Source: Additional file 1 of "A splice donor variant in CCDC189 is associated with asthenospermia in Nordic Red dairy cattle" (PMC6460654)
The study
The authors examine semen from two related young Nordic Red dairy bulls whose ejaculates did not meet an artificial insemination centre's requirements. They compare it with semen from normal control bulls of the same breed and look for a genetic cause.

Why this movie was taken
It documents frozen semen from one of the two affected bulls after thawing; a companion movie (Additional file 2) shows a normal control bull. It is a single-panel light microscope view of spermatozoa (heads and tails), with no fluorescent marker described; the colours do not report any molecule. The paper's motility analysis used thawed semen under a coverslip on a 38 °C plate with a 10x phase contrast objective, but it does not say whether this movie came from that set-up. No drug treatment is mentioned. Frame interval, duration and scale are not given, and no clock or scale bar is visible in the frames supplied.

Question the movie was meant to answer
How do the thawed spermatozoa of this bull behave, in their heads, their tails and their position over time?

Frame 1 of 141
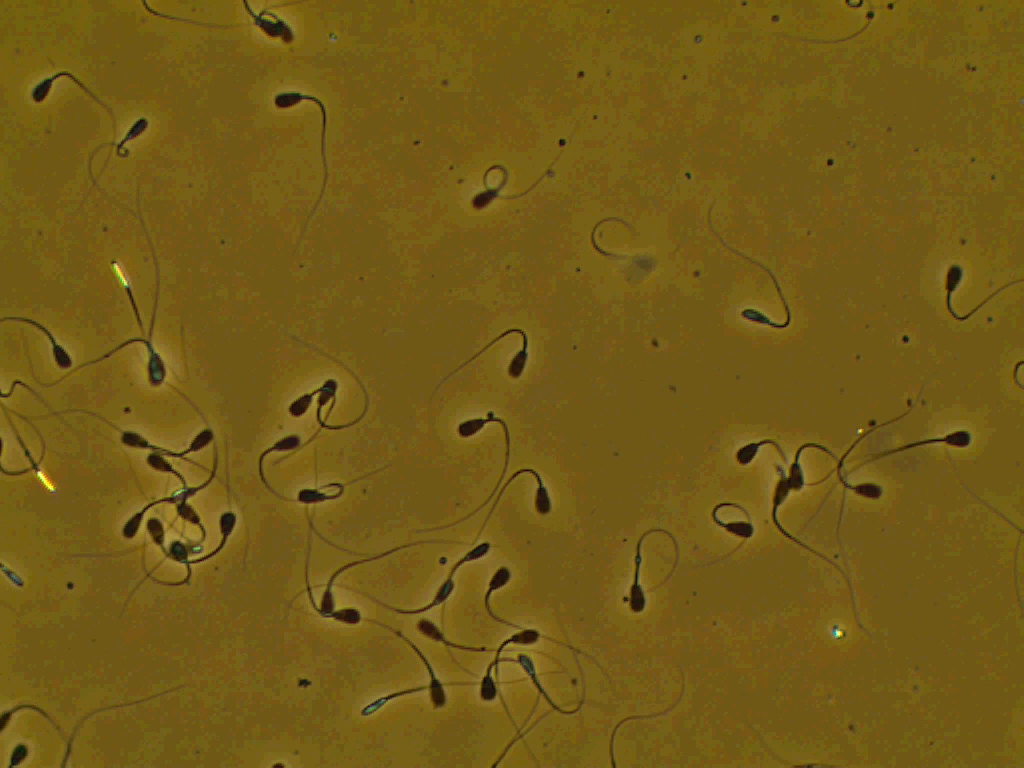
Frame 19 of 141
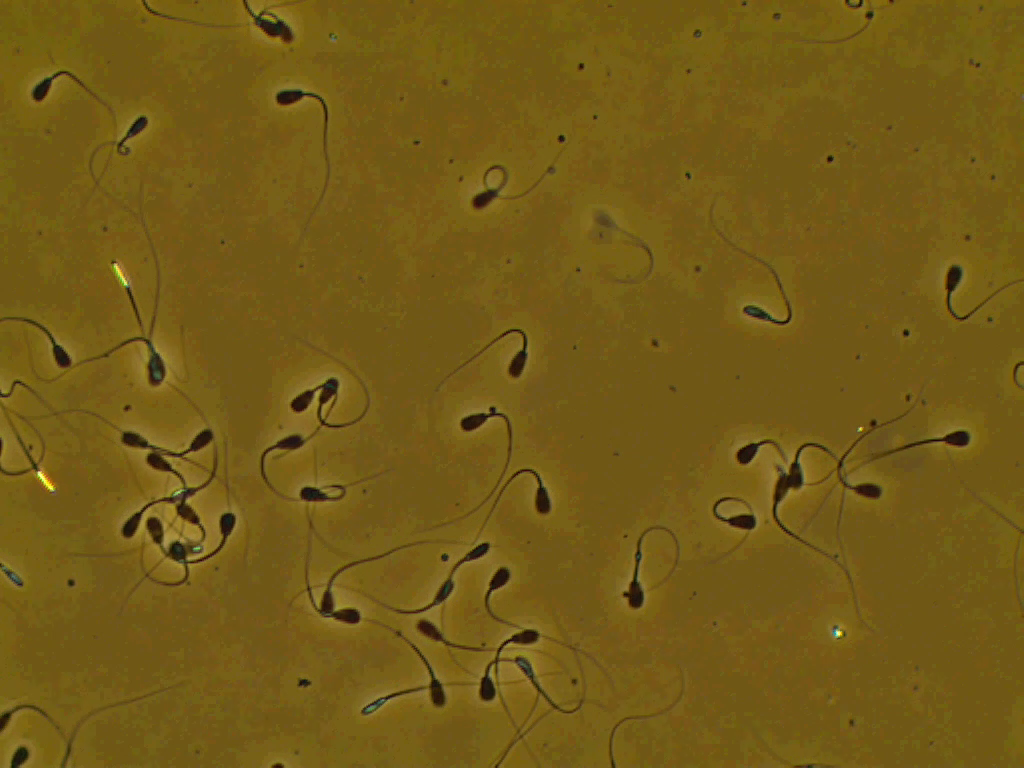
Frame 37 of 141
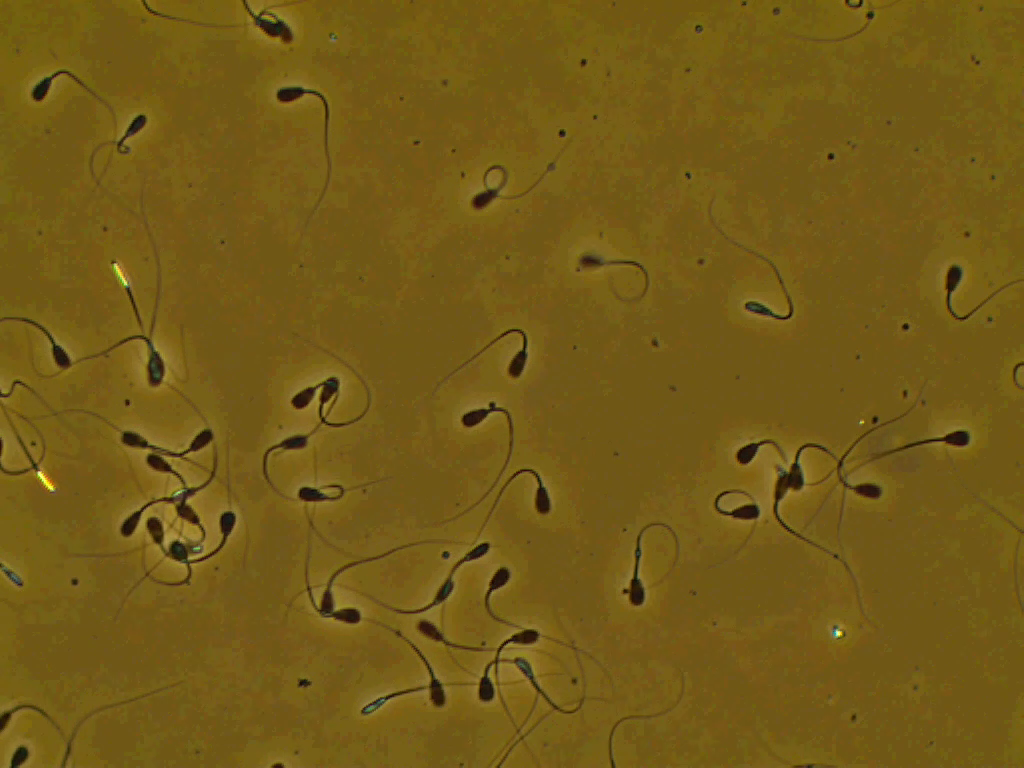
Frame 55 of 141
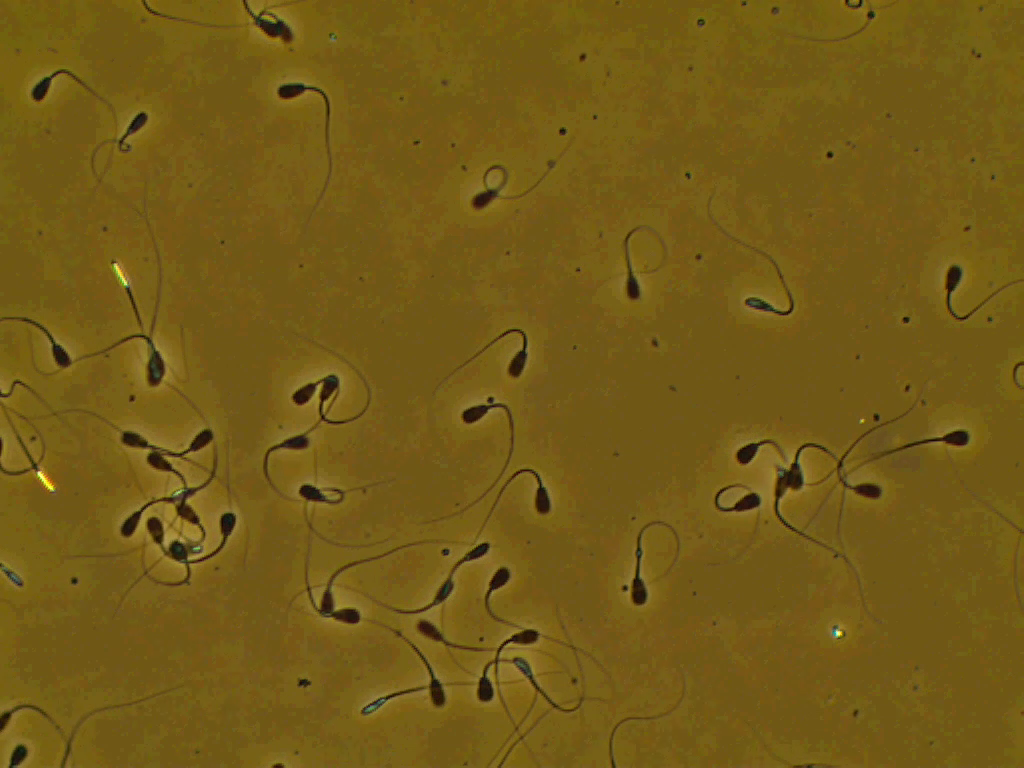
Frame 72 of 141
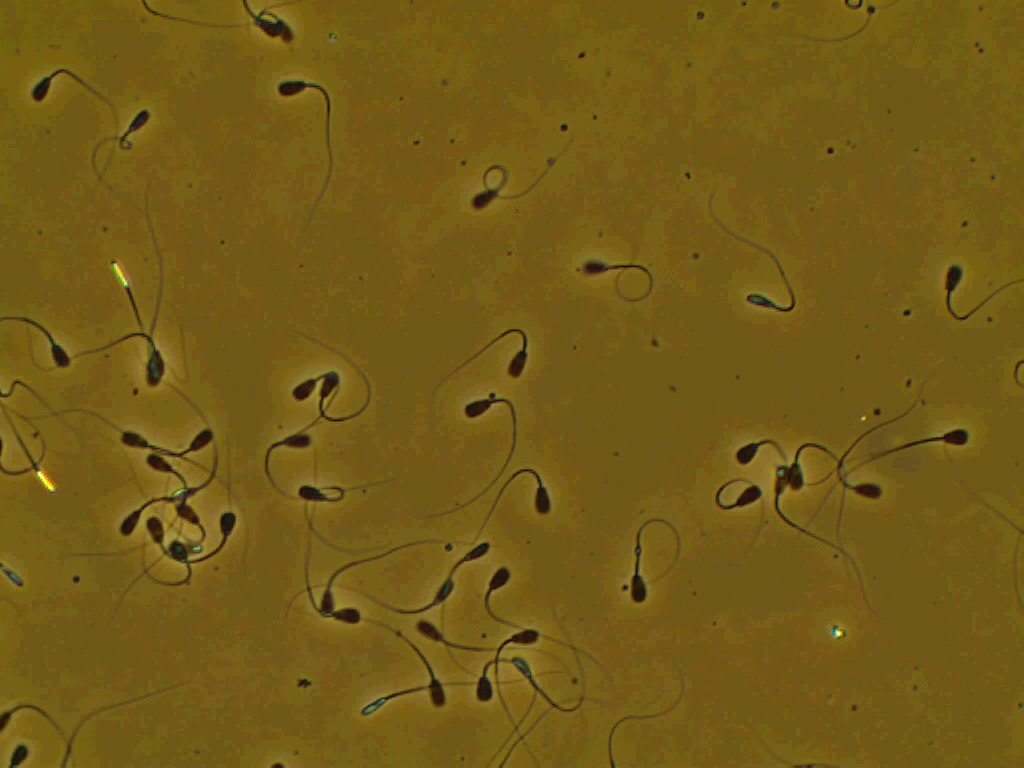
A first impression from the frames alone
A flagellum that still cycles but produces a one-way ratchet: curling turns the cell, opening hardly turns it back. Seen: the free cell makes about six and a half turns, all counterclockwise, and its centre shifts only about one head length. Its main bend always lies on the same side. Earlier notes put head advance at about 40° per frame on curling and about 7° on opening. Established: swimming at this scale needs a stroke that does not simply retrace itself, and normal forward swimming needs roughly balanced opposite bends. Inference: dyneins on one side of the proximal axoneme drive the curl, and elastic recoil or a weak opposing stroke opens it. The defect in this bull may therefore be in switching or balance rather than in motor power. It is the only clearly active cell, so it may not represent the sample.

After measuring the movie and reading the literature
One infertile bull's sperm spins in place
In one thawed sample from an infertile bull, a single active sperm turned about six and a half times on the spot with its main tail bend always on the same side; whether the turning comes from the curling or the opening half of the stroke cannot be told from this movie.

Three limits come first. Everything rests on one active sperm from one affected bull. The tests that would show mechanism, high-speed recording, calcium or ATP reactivation and repeats in genotyped cells, cannot be made from this file. Control cells were viewed but not counted.

What is seen is a one-directional spin. The cell gains 6.48 turns counterclockwise in 141 frames while its mean position shifts by about one head length. Its main tail bend is on the same side in 121 of 121 scored frames; 20 frames were too blurred or badly traced to score.

The first reader saw the head advance on curling and hardly return on opening. That head asymmetry is real, and it persisted when curl was measured within the tail: 25° against 8°, or 32° against 6° on a shorter stretch. It does not by itself make a ratchet. When a free cell curls, head and tail swing against one another, and shape change alone turns the head by about 13°. Rotation fitted to head and tail together was 17.2° on curling and 17.8° on opening. This fit is not decisive: another curl measure gave 22° against 16°, weightings that count little tail favour curling, and three of eighteen weightings significantly favour opening. The driving half of the stroke cannot be told.

Two other features are noted. The tail pauses three times in the curled posture, creeping slowly onward. In the ten most open frames the first part of the tail seems to bend slightly the other way, but choosing those frames favours that result; it is visible by eye in about four. Passive opening is therefore neither shown nor excluded.

The simplest explanation is a beat with a large constant bend. Non-rolling bovine sperm with asymmetric beats are known to circle. In the control movie, the frames viewed show progressing cells and no such spinner was noticed, without a count. Calcium or thaw effects remain live.

The paper mentions peculiar bending and minor movement, and Figure 1 already shows normal axonemes. The spin and pauses are not described in the passages read. The nearest precedent is the KIF9-deficient mouse, with one-sided bends, stalls and circling among 153 sperm. What is left as new is a single comparable cell from a CCDC189-mutant bull. A link between that mutation and the spin is inference.

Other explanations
1. A ratchet with active curl and passive elastic opening. For: head and midpiece steps, larger rotation across blurred-head frames, and several whole-cell weightings that lean towards curling. Against: equal whole-cell rotation at the default weighting, the reverse result when more tail is counted, and a head swing expected from shape change alone. A reverse bend in open frames would not exclude it, as overshoot looks similar. About 25%; compatible with a large mean bend.
2. Calcium-driven asymmetry or thaw damage. For: a review states that calcium can lock dyneins on one side on and arrest flagella; pauses occur in the curled state. Against: control sperm, also frozen-thawed, mostly progress in the frames viewed, though not counted. About 40%; can coexist with the main explanation.
3. Weak tether or surface contact. For: the cell shifts only about one head length. Against: head and loop both move, without a fixed point. About 10%.
4. Sampling artefact of direction. Against: slow counterclockwise creep in three holds and mean steps of 16.7°. Under 3%.
5. Camera drift. Nearby debris is almost still. Excluded as the cause.

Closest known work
Nearest: PMC7136151 (passages opened). Kif9-mutant mice: central-pair-associated protein, normal ultrastructure, most sperm bend only to the hook side (105 pro-hook stall, 30 anti-hook, 18 without stall, of 153), circular trajectories. Same: one-sided bend, circling, normal axoneme. Differs: mouse, other protein, 153 cells against 1 here. Left as new: only that one sperm from a CCDC189-mutant bull shows comparable one-sided spinning with pauses.
PMC8387022 (passages opened): bovine non-rolling sperm with asymmetric beat swim in circles. Same species and mechanics; it explains the spin without the mutation. Differs: cells propel along the circle.
PMC4354980 (passages opened): non-rolling mouse sperm circle; tethered ones spin.
PMC10437088 (passages opened): Ccdc189 knockout mouse, coiled, curved or short flagella and low motility; places the protein at a radial spoke; no waveform in the passages read.
PMC8048621 (passages opened): review on one-sided dynein activation by calcium.
PMC5680276 and PMC9846173: abstracts only.

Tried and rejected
Whole-cell ratchet: not robust in either direction, so neither accepted nor excluded. First curl measure: dropped as independent evidence because heading error raises both curl and rotation; replaced by an internal tail measure, with which the head asymmetry persisted. My earlier wording that the contrast merely shrank was too strong and is withdrawn. Reverse proximal bend: kept only as a suggestion, because frame selection shares the heading error. Beat frequency: not estimated, as the frame interval is unknown and the beat is undersampled. Other motile cells: seven smaller difference hotspots showed slow drift or reorientation, no strong beat in the frames seen. Control cells were not counted. Duplicate frames: none evident.

